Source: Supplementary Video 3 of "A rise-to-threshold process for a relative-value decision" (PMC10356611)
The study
The authors record from oviposition descending neurons (oviDNs), brain neurons already known to be needed for egg laying, in adult female Drosophila melanogaster choosing where to lay.

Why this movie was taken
It is an example recording around one egg-laying event. A head-fixed fly walks on a rotating wheel with agarose floors separated by plastic barriers, while one side of its brain is imaged by two-photon microscopy. oviDNs express the calcium sensor GCaMP7f (brighter when calcium rises). Left: side view of fly and wheel, with a tracked dot on the wheel. Middle: close-up of the fly; coloured dots are software-tracked points, which include neck, ovipositor and proboscis tip. Right: brain fluorescence at an oviDN cell body in false colour, apparently blue low to yellow/red high. Below: fly position on the wheel (degrees) and oviDN ∆F/F against time in seconds; a moving vertical line marks the current time, and fixed coloured lines mark annotated behavioural events (no key in the frames). Brain images and ∆F/F are smoothed over 2 s. Playback 5×; about 1760 to 2042 s on the axis. No scale bar; sucrose content of the floor not stated.

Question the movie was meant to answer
How does calcium in the oviDN cell body relate over time to the fly's behaviour around egg laying?

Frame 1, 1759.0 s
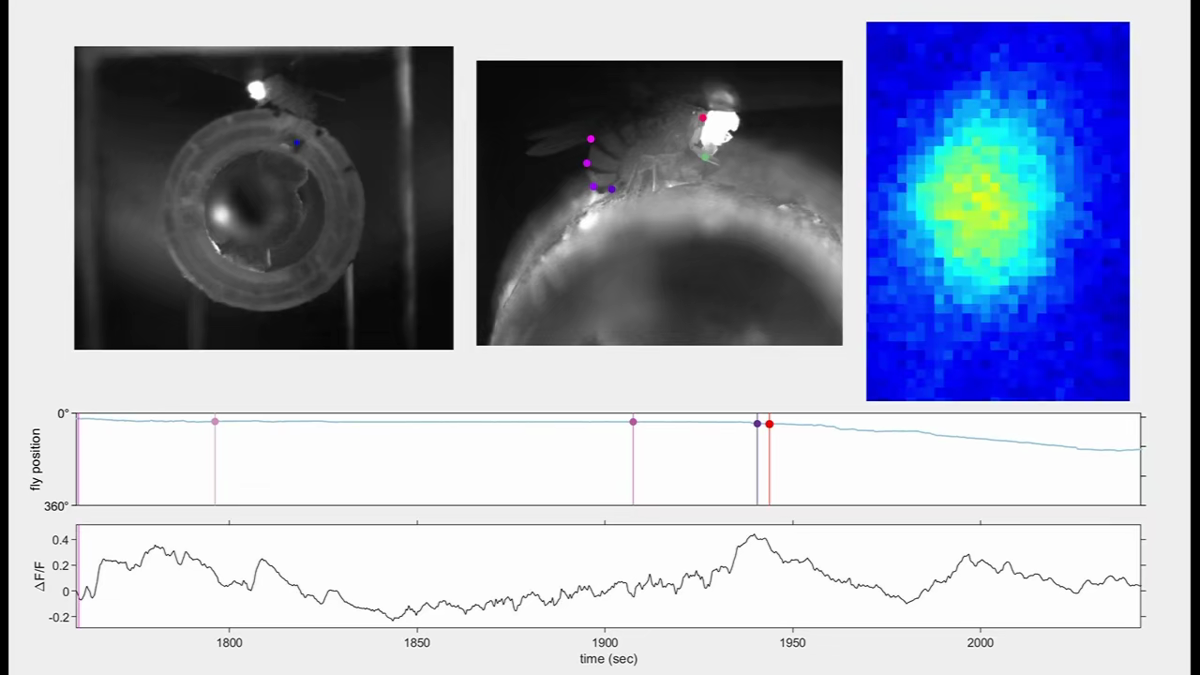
The system is a circuit that lets a female fly turn the choice of a site into the act of laying. oviDNs have their cell bodies in the brain and send axons down to the ventral nerve cord, where motor circuits bend the abdomen and work the ovipositor and reproductive tract. From other work, a mated female ovulates an egg into the uterus, explores and tastes substrates, then curls her abdomen, probes and deposits the egg; oviDNs are needed for this last sequence. GCaMP7f in the soma gives a slow, filtered report of their activity, so the experiment can ask whether calcium jumps only at laying or changes gradually through the decision beforehand.

At present the fly stands on the agarose with her abdomen already curled steeply under her, the tracked ovipositor tip at or very near the surface, a posture that fits probing or preparing to lay. No egg being expelled can be made out. The oviDN soma shows intermediate fluorescence, with ∆F/F close to zero, so a bent abdomen does not by itself require high somatic calcium. The full trace, drawn in advance, shows a trough near 1843 s, then a slow climb to about 0.4 near 1940 s, just before two closely spaced unlabelled events, while she barely changes position on the wheel.

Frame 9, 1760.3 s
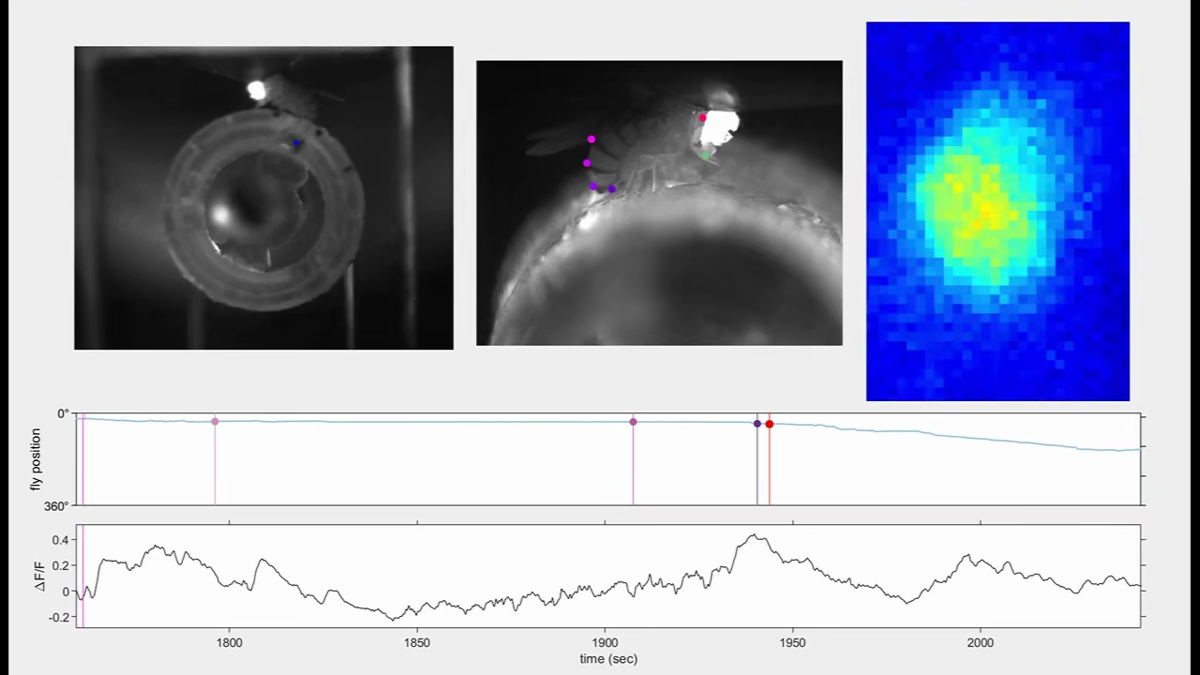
The oviDN stays close to its baseline activity while the fly holds her egg-laying-like posture. Her abdomen remains curled under her, the tracked ovipositor tip stays at or very near the agarose, and the wheel does not turn appreciably. Motor circuits in the ventral nerve cord are probably keeping the abdominal muscles contracted, but the movie cannot show whether low ongoing oviDN firing helps sustain the bend.

GCaMP7f fluorescence in the middle of the soma is slightly stronger by the end, matching only a small wiggle around zero in ∆F/F. With 2 s smoothing and a slow somatic calcium signal, this is too small and brief to count as a burst of firing. A clear rise, to about 0.25, comes only a few seconds later in the pre-drawn trace, so the bent posture is already established before that increase.

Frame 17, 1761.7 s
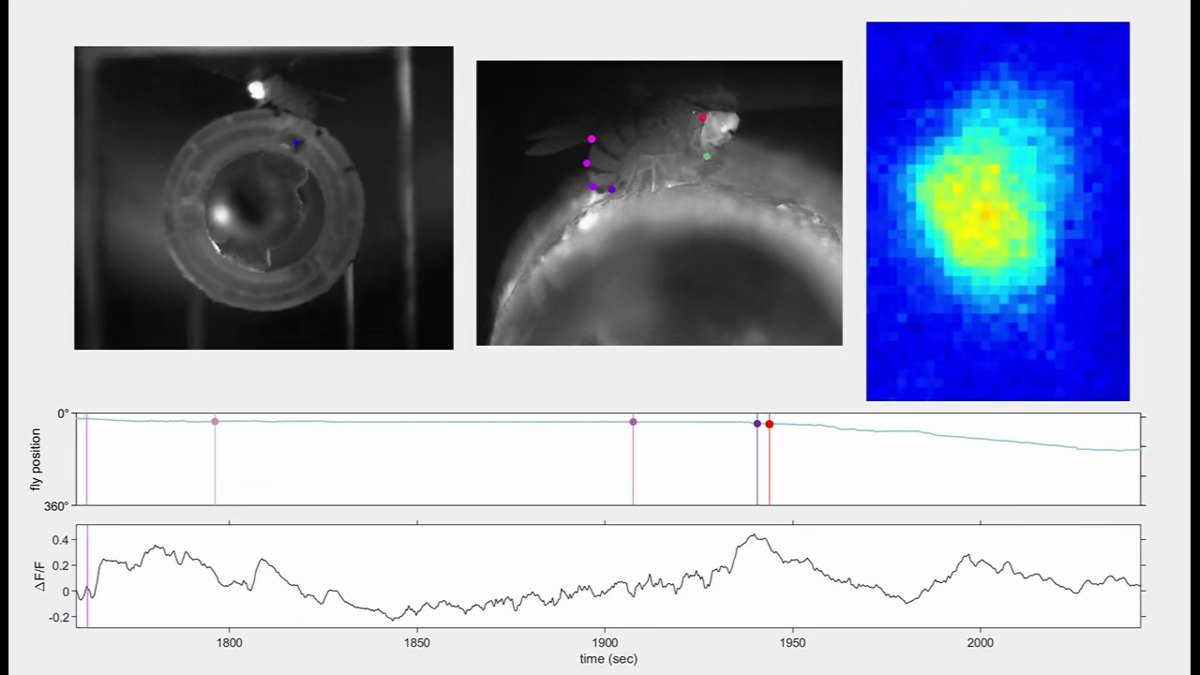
The fly and her oviDN both remain in the same state: she holds the abdominal bend, with the ovipositor tip still at or near the agarose, while somatic calcium stays close to baseline. The tracked abdominal points, neck and proboscis tip keep almost the same arrangement, and the wheel does not turn, so there is no new step, probing stroke or proboscis extension to pair with the neural signal.

GCaMP7f fluorescence strengthens slightly across the middle of the soma and then wavers, as ∆F/F makes another small excursion just above zero. Ordinary fluctuation in synaptic input or firing could cause this, but so could imaging noise or slight brain movement. The continued bend without a sustained calcium rise strengthens the earlier point that posture and somatic calcium are not locked together from moment to moment. The abrupt dimming over the head is probably a change in scattered imaging light, not oviDN activity.

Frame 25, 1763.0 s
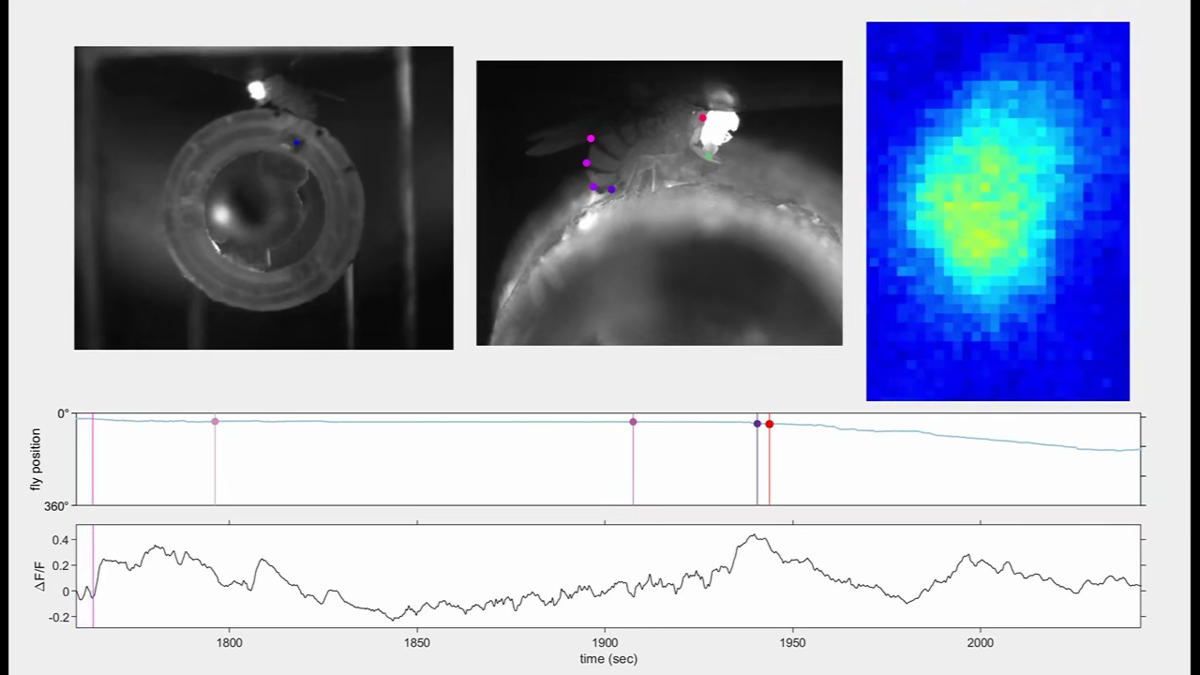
The oviDN soma gives up its small calcium gain and returns to baseline, while the fly goes on holding the abdominal bend. GCaMP7f fluorescence weakens across the middle of the soma early in the interval and then stays fairly steady, as ∆F/F slips from just above zero to slightly below it. The cell's outline becomes broader and more diffuse at the same moment, so brain movement or a change of focus probably accounts for at least part of the dip. A brief easing of excitatory input or firing could also contribute, but the change is no larger than the earlier wiggles.

The ovipositor tip stays at or near the agarose, the proboscis does not extend, and the wheel stays still, so no visible action accompanies the dip. Abdominal posture therefore persists through both small upward and downward calcium fluctuations. The pre-drawn trace turns sharply upward almost immediately after this point, so this dip is not the start of a sustained fall in oviDN activity.

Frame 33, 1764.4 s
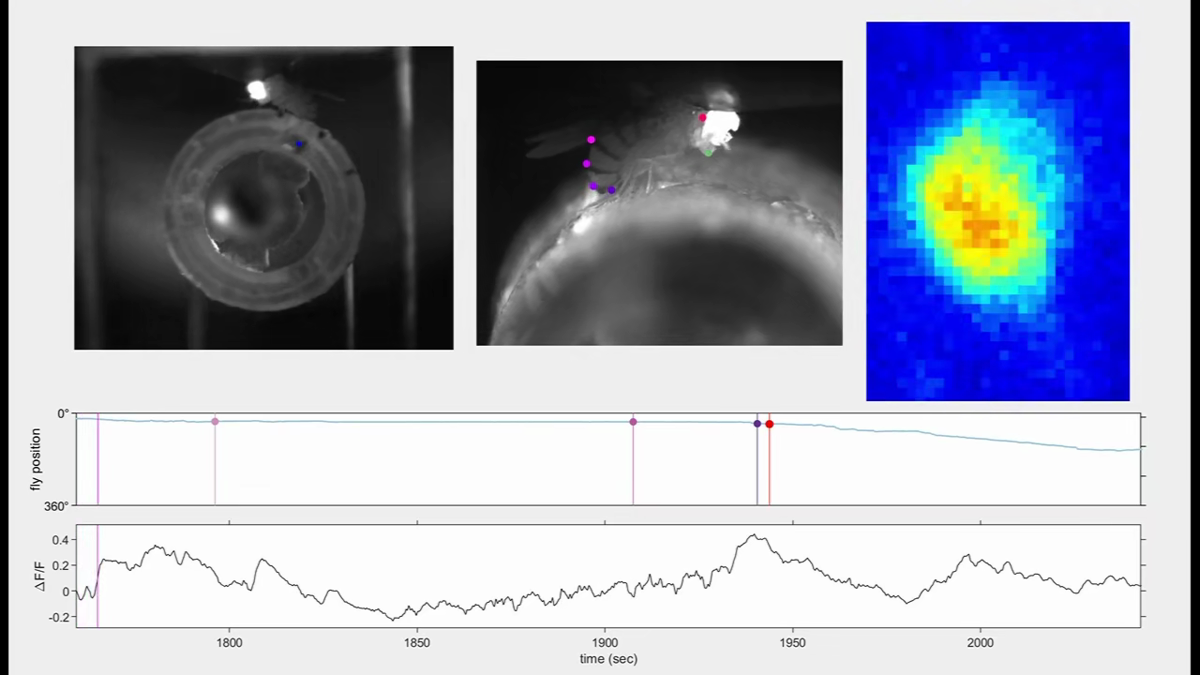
The oviDN now shows its first clear calcium rise of the movie, while the abdomen stays bent and the ovipositor tip stays at or near the agarose. GCaMP7f fluorescence changes little for the first half second, then strengthens across the core of the soma as ∆F/F climbs from just below zero to above 0.1. Increased excitatory input, with spiking and calcium entry through voltage-gated channels, would explain this. The 2 s smoothing hides the exact onset.

The soma also becomes more compact, dimming on one flank as its core brightens, so brain movement or a shift in focus probably exaggerates the rise. The fly moves a foreleg at the same time: folded under her head until now, it reaches forward and then swings up in front of her. She is therefore becoming active just as calcium rises, and either the movement or the state behind it could accompany the oviDN signal. The proboscis stays retracted, no egg appears, and the abdomen does not move.

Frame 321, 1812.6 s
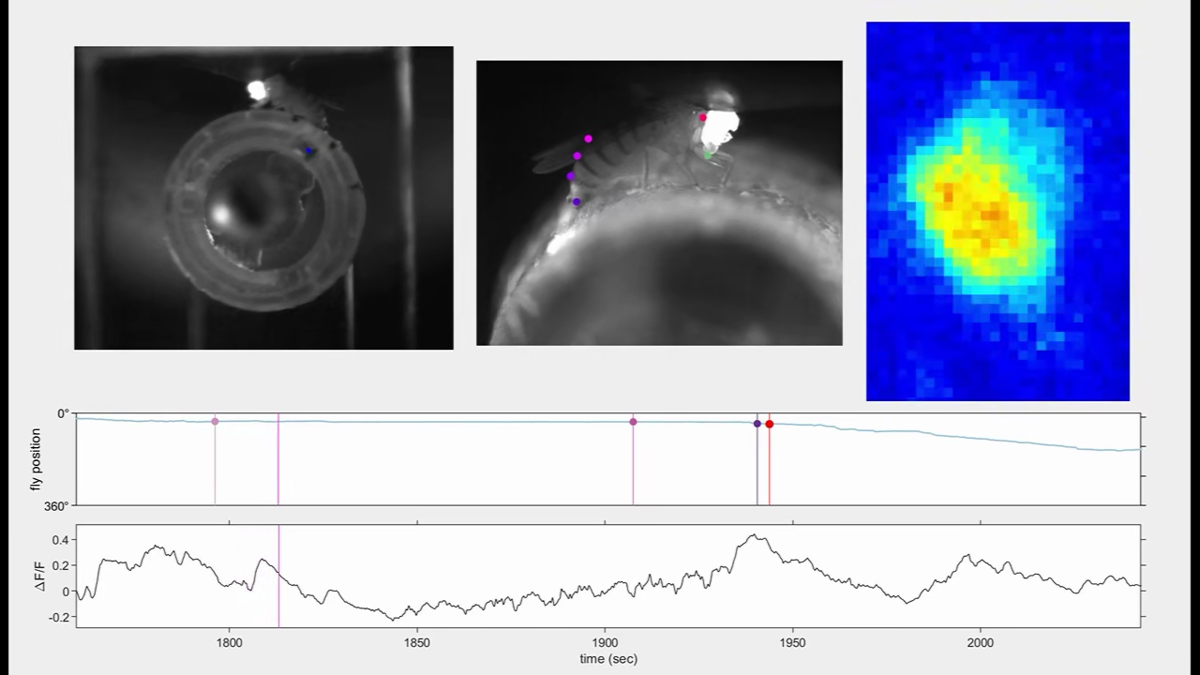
The fly opens her abdomen out of the deep curl and begins to stretch it, while her oviDN goes through one broad calcium rise and a second, brief one. ∆F/F reached about 0.25 by 1766 s with the curl still held, then about 0.35 near 1780 s, just as the abdominal tip swung open over roughly 3 s. Here calcium rose while she uncurled, the reverse of a simple command to bend. It then slipped to about 0.15 at the unlabelled event near 1796 s and close to zero by 1806 s. By that event the pale ovipositor was pushed out and pointed down, with the neck-to-tip distance about a quarter longer than at the start. The event probably marks the start of ovulation, when an egg is moved into the uterus, but the reproductive tract is not visible.

The second rise, to about 0.25 near 1809 s, coincides with a lift of the abdominal tip clear of the agarose for about 5 s, with the hind legs reaching back. Changing synaptic drive, feedback from the moving abdomen or slight brain movement could each contribute. After about 1811 s the tip drops back toward the surface with the abdomen still extended, and ∆F/F falls to about 0.16. The wheel turned only about 10°, mostly before 1776 s, and no egg is visible.

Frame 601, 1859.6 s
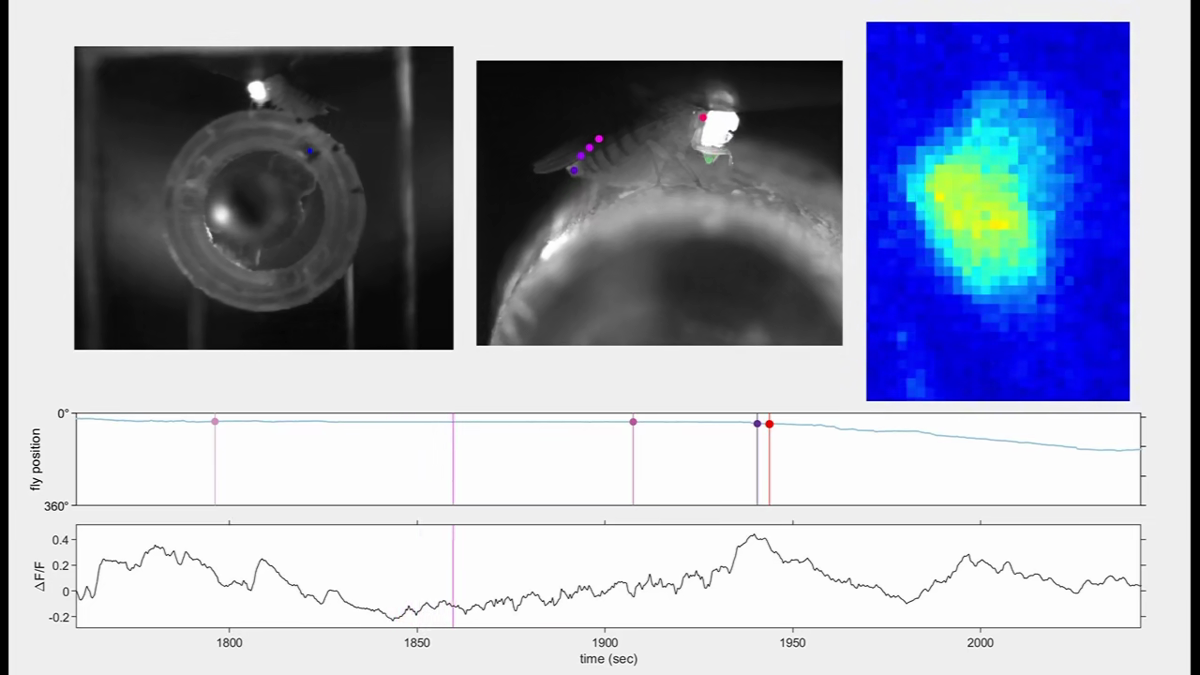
The oviDN has passed through its lowest calcium level of the movie and is just beginning to recover, after the fly stretched her abdomen to its greatest length and then drew it in. With the pale ovipositor pushed out and reaching down toward the agarose, her neck-to-tip distance stayed near its maximum for most of the time until about 1842 s, over a third longer than in the opening curl. ∆F/F fell over about 35 s from the 1809 s peak to −0.2 near 1843 s, close to the moment the stretch ended. A short contraction and lift of the tip from about 1825 to 1830 s came with a small rebound to about zero. Excitatory drive probably waned, or inhibition grew; the decline is far slower than the sensor's own decay. GCaMP7f has dimmed across the soma's core while its outline is much the same, so lower calcium fits better than a focus shift.

Since 1842 s she has retracted the ovipositor and lifted its tip well clear of the agarose, and the wheel has barely turned. The stretch probably belongs to ovulation: in another movie of the study, a free fly with fluorescent eggs lengthens her abdomen as an egg is followed down her tract. Other work reports that oviDN activity dips during ovulation (PMC9616500), which fits this trough, although her uterus cannot be seen.

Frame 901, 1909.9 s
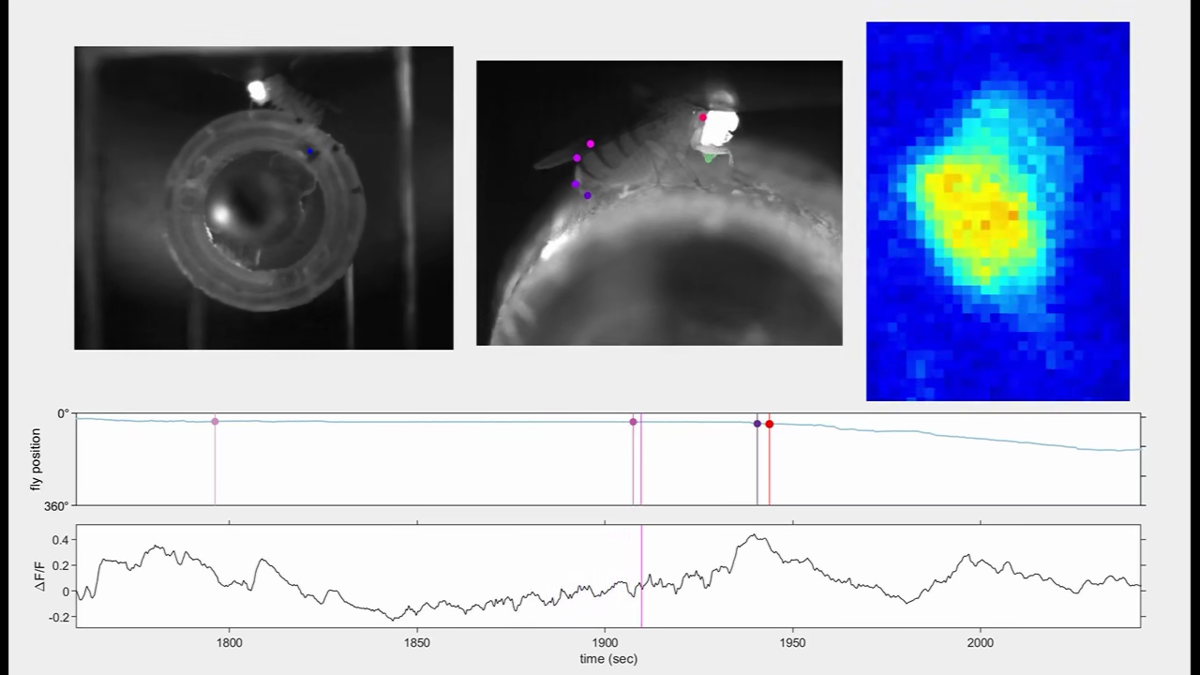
The oviDN is regaining calcium gradually, and the fly has begun to curl her abdomen again. Over 50 s the soma's GCaMP7f has brightened and ∆F/F has climbed from about −0.1 to just above zero, a slope too slow to be set by the sensor. Slowly growing net excitation, or waning inhibition, could produce this ramp. It has proceeded with almost no wheel movement, so walking to a new site did not drive it. Meanwhile she pushes her proboscis partly out and back every 2–3 s without its tip reaching the agarose. Calcium shows no clear wave locked to this rhythm, so the ramp is not simply its by-product; what the extensions do is unclear.

The abdomen first made a brief trial bend from about 1894 to 1897 s, with ∆F/F near zero, then relaxed. At about 1907.5 s, as calcium sat in a small dip, the abdomen bent again within about 2 s and stayed bent, with the ovipositor tip near the agarose. This onset falls on the unlabelled event near 1907.5 s, which may mark the switch from ovulation to searching for a laying spot. Both bends started without a calcium burst, so renewed bending does not need one. No egg is visible.

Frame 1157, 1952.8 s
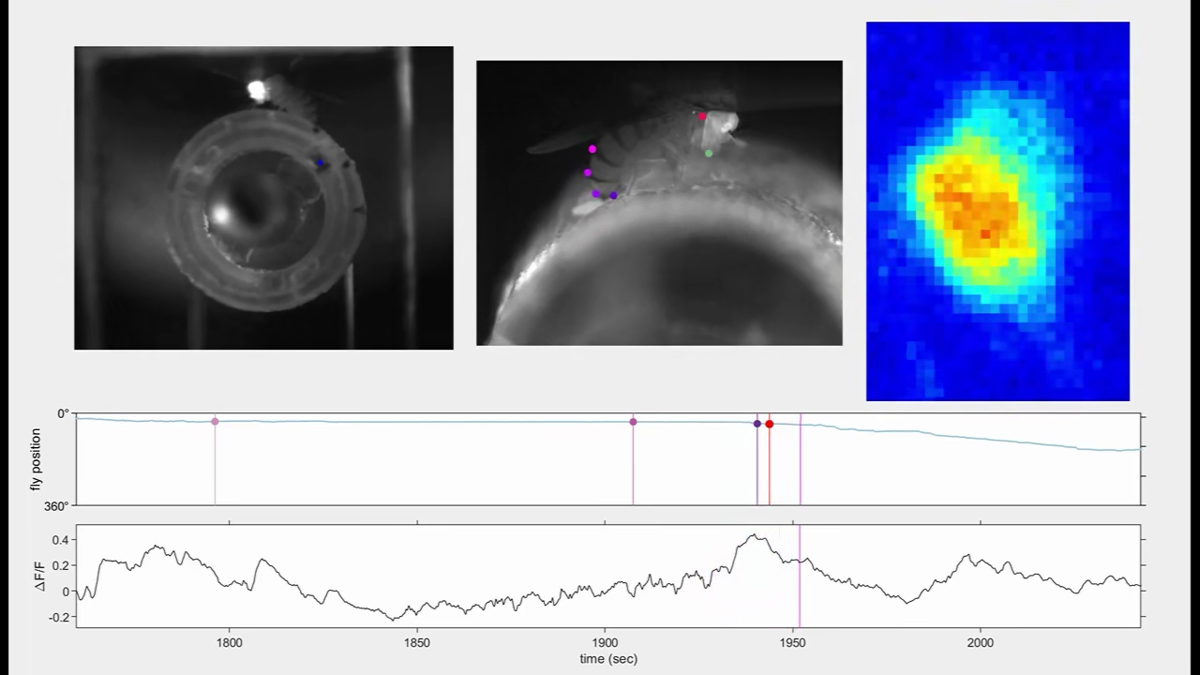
The fly has laid an egg, and her oviDN is now winding down. She held the bend from 1910 s while ∆F/F crept up to about 0.2, then calcium climbed steeply from about 1934 s to 0.44 near 1940 s. During that climb she did not bend further: the abdomen partly opened, the ovipositor tip lifted, and around the peak she stepped forward a few degrees. At the first of the paired events, near 1940.6 s, the abdomen dropped sharply into a new bend. A pale egg end is marked at the ovipositor by about 1942 s and slides out over the next 8 s or so; the event near 1944 s probably marks deposition. The final bend therefore begins at or just after the calcium peak, and calcium is already falling while the egg emerges. Other work reports that oviDN activity crosses a threshold just before the final bend (PMC9616500), which this order fits but one egg cannot prove.

∆F/F then levels off near 0.25, and the soma is still brighter than at 1910 s. The abdomen curls tighter as the egg comes free, so tight curling does not require peak calcium. Over the last few seconds the ovipositor tip tucks forward as the egg shifts behind it, partly because the wheel is starting to turn slowly.

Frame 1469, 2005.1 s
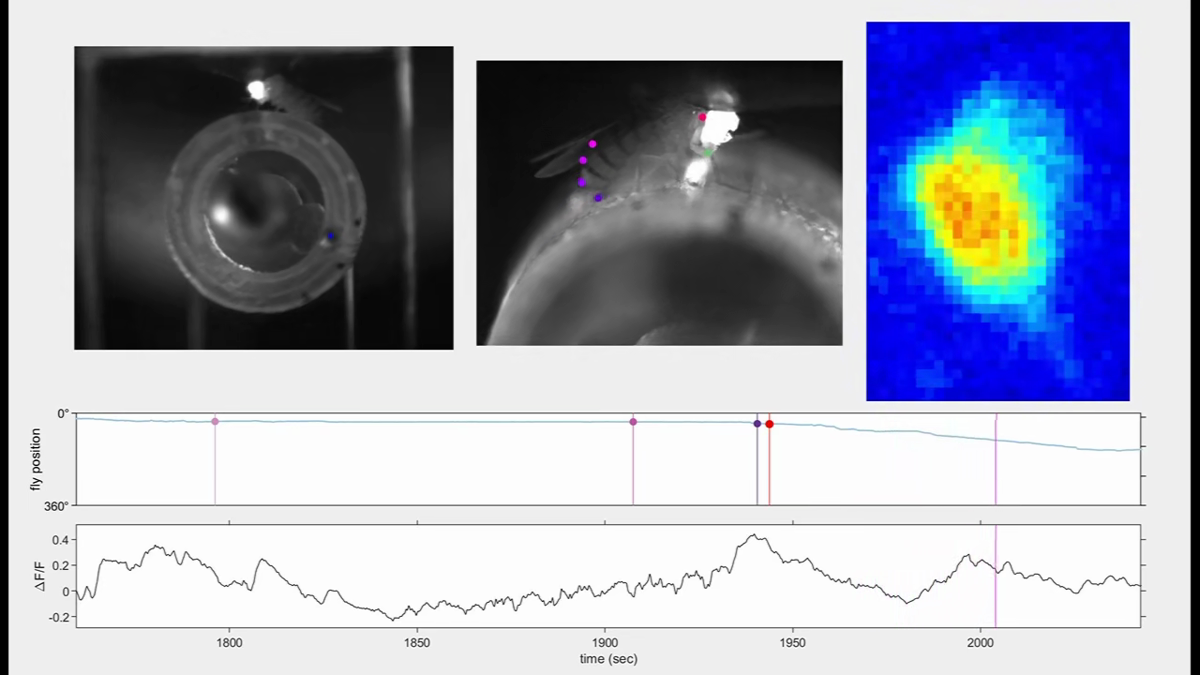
The fly has left her egg behind and resumed exploring, while her oviDN has gone through another full swing that ends in no visible laying. She walked from about 1955 s, paused from about 1973 to 1983 s and then walked on, about 65° in all, taking the egg out of the close-up. Calcium sank steadily to about −0.1 near 1980 s through both the walk and the pause, while her abdomen stayed as tightly curled as just after laying. Hind legs reached back along the abdomen during this time, probably cleaning it. ∆F/F then climbed to nearly 0.3 by about 1997 s, with the abdomen loosening as she set off again. Neither locomotion nor curling alone therefore sets somatic calcium, and the earlier winding down was only temporary.

From about 2001 to 2004 s the abdomen opens and lifts, and a pale, rounded blob appears at its tip. It is shorter and rounder than the egg and stays behind on the agarose as the tip moves off, so it is probably an excreted droplet. GCaMP7f in the soma core dims slightly as ∆F/F slips below 0.2. The second peak stayed below the laying peak, as a threshold would predict, but without a ready egg no excitation could produce laying.

